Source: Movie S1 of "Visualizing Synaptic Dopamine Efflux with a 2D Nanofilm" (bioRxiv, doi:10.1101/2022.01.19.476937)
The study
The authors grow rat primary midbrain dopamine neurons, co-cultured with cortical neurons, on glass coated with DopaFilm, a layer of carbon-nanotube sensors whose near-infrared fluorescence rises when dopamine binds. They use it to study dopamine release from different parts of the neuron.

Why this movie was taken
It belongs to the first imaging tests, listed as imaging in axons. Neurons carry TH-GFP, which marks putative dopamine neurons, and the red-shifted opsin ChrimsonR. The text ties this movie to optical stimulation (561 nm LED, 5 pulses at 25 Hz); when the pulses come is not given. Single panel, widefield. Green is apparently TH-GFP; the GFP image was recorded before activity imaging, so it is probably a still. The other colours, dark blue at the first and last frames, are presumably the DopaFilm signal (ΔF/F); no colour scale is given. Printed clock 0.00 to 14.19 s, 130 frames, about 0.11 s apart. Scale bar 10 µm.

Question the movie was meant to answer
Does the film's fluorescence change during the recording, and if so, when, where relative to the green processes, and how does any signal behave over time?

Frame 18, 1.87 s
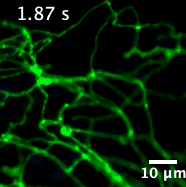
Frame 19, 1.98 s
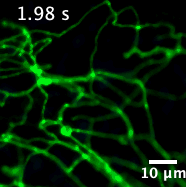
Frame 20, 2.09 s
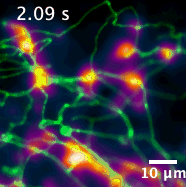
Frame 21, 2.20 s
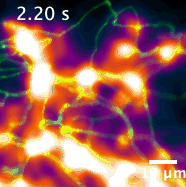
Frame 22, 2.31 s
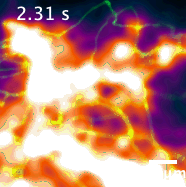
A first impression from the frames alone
The bright zone stops along a line of fibres, as if they limited dopamine spread. Seen: from 2.20 to 2.75 s the edge of strong signal lies along the descending right-hand fibre and turns diagonally along the oblique fibres, leaving a wedge-shaped dim gap next to clipped film. At 3.19 s the strip just beyond the fibre is still dim. Established: free dopamine crosses several micrometres in about 0.1 s, so a steep edge lasting about half a second is unexpected if spread is unhindered. Inference: DAT uptake along these fibres, an unlabelled cell sheet hugging the film, or a patch of poorly responsive film could pin the edge. A last row of sources at the arbor's border could also look like this.

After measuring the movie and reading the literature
Dopamine glow crosses the fibre, much as diffusion predicts
In one recorded stimulation the bright dopamine signal seems to stop at a nerve fibre, but measured frame by frame it moves past it about as free spread from the nearest release sites predicts, leaving only a faint dim strip of untested cause.

What could not be tested comes first: there is no uniform dopamine wash, membrane image or uptake blocker for this field, and one stimulation only. Cause is therefore open where the simple model fails.

The first reader saw the bright dopamine signal end on a descending fibre for about half a second. A dim area is there. The edge, however, is not held. I recovered relative dF/F from the colour map. The half-scale contour stood 1.0, 3.3, 6.9 and 9.2 um beyond the fibre in successive frames from 2.20 to 2.53 s; only the highest level tested, 0.7, stayed within about 2.5 um. The near gap rose from 44 % of the inside strip at 2.09 s to 77 % at 2.42 s and 91 % at 3.63 s, peaking later than the inside. That is a gap filling.

At 2.09 s the outermost hotspots lie on this fibre's shoulder and on the right-hand cluster, which the authors mark as active boutons (Fig. 2C). Blurring that frame without a wall, with the gap held out of the fit, predicts near-gap to inside ratios of 0.55, 0.70 and 0.76; observed 0.57, 0.70 and 0.77, in 3 of 3 early frames. The far gap is never below prediction in them. A wall, even 10 % permeable, would have given a several-fold steeper slope in the linear model. Fitted diffusivities of 74-112 um2/s in frames 22-23 fit the paper's 110.

Against this: the held-out fit over-predicts absolute levels. With the paper's saturating response curve the near gap is over-predicted in 6 of 6 frames, by 0.04-0.13, while the far gap agrees within 0.04. Observed slopes exceed free spread, and from 2.53 s the blur model fails across the field. So a faint local dip remains just beyond the fibre. A dip near and none far is not what a wall gives. Uneven film is one candidate: a uniform wash in Fig. S2A shows roughly twofold patches. Local uptake or a cell-sheet rim are others; none was tested here.

Movie S2 has a dim outer zone in another arbor, about as dim as its distance from sources implies, but two other boxes there are lower than predicted. In one further arbor a border along a bundle survives nomifensine (Fig. 3G). Fig. S9C shows uneven axonal spread too.

Verdict: for this event, spread from sparse boutons at an arbor's rim, already described by the source, explains most of the early picture (about 78 %). A fibre barrier is not supported. Washing dopamine over this same field with a membrane stain would decide the rest.

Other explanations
1. Low-gain strip of film adding the dip: about 50 % as contributor, 10 % as main cause. For: dip near, none far, under the Hill curve; Fig. S2A, an unidentified field in uniform 10 uM dopamine, shows contiguous patches roughly twofold dimmer; a dim zone above the cluster keeps a fixed ratio 0.61-0.64 through frame 60. Against as main cause: the near-gap ratio rises 0.44 to 0.91. Untested in this field. 
2. DAT uptake pinning the edge: about 4 %. Local loss could add to the dip, and this arbor was never given a blocker. Against: front crosses, far gap fills as predicted. In 1 other arbor (Fig. 3G) a sharp border along a bundle is still there 3 s after stimulation in nomifensine: a different case, indirect evidence. 
3. Wall or cell sheet at the fibre: about 3 %. Sealed and 10 % permeable walls rejected in frames 21-24 in the linear model; more permeable walls, and walls under the Hill curve, were not tested. 
4. Colour map: contributes; purple-to-orange spans 0.5-0.75, so a slope looks like a line (inference). 
Remaining few per cent: unmodelled mixture.

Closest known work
Nearest, opened: PMC9363124 (eLife version of the source; passages read). Same: free spread from sparse boutons, D about 1.1e-6 cm2/s, axonal spread FWHM about 6.6 um; it already says expansion is 'constrained by transporter activity and local three-dimensional ultrastructure'; tau_off 4.38 s ACSF, 5.70 s nomifensine. Left as new: only the measurement that this edge moves, and an unexplained dip of about 0.1 beside it. 
Not opened beyond the search extract: PMC7728201 (dopamine release/diffusion/uptake model); PMC3741295 (glial diffusion barriers for glutamate, simulation).

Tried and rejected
Pinned edge: levels 0.4-0.6 move outward; level 0.7 stays within about 2.5 um in frames 22-24 and 26-28. Edge-fibre coincidence: marginal in frame 21 only. Walls, linear model: rejected. Exceptional steepness: top 8-9 % in a place chosen by eye. Pure film defect: near-gap ratio not constant; a mixed cause stays open. Small dark hole inside the bright zone used as a film-defect comparison: its ratio to its ring also rose, 0.40 to 0.89 by frame 24, then fell to 0.69 at f30, so it did not serve as a clean fixed-gain control and weakens the 'rising ratio excludes low gain' argument. Held-out and Hill fits: the first supports the ratio but not absolute levels, the second leaves a near-gap dip. A check's interior random segments exclude clipped ones, which may bias the comparison. 
Movie S2, first large transient: gap 0.19 at frame 181 against a 14-18 um bin median 0.16; far gap 0.11 against 0.12 for 18-24 um. Bins include those pixels, so this is weak. Free fit gives 0.14 and 0.06, so observed is not lower. But D is 42-49 um2/s in frames 176-181, 2 and 19 in frames 174-175, and the zone below the oblique fibre is LOWER than predicted (0.22 against 0.28), as is the right-hand top box (0.52 against 0.61).

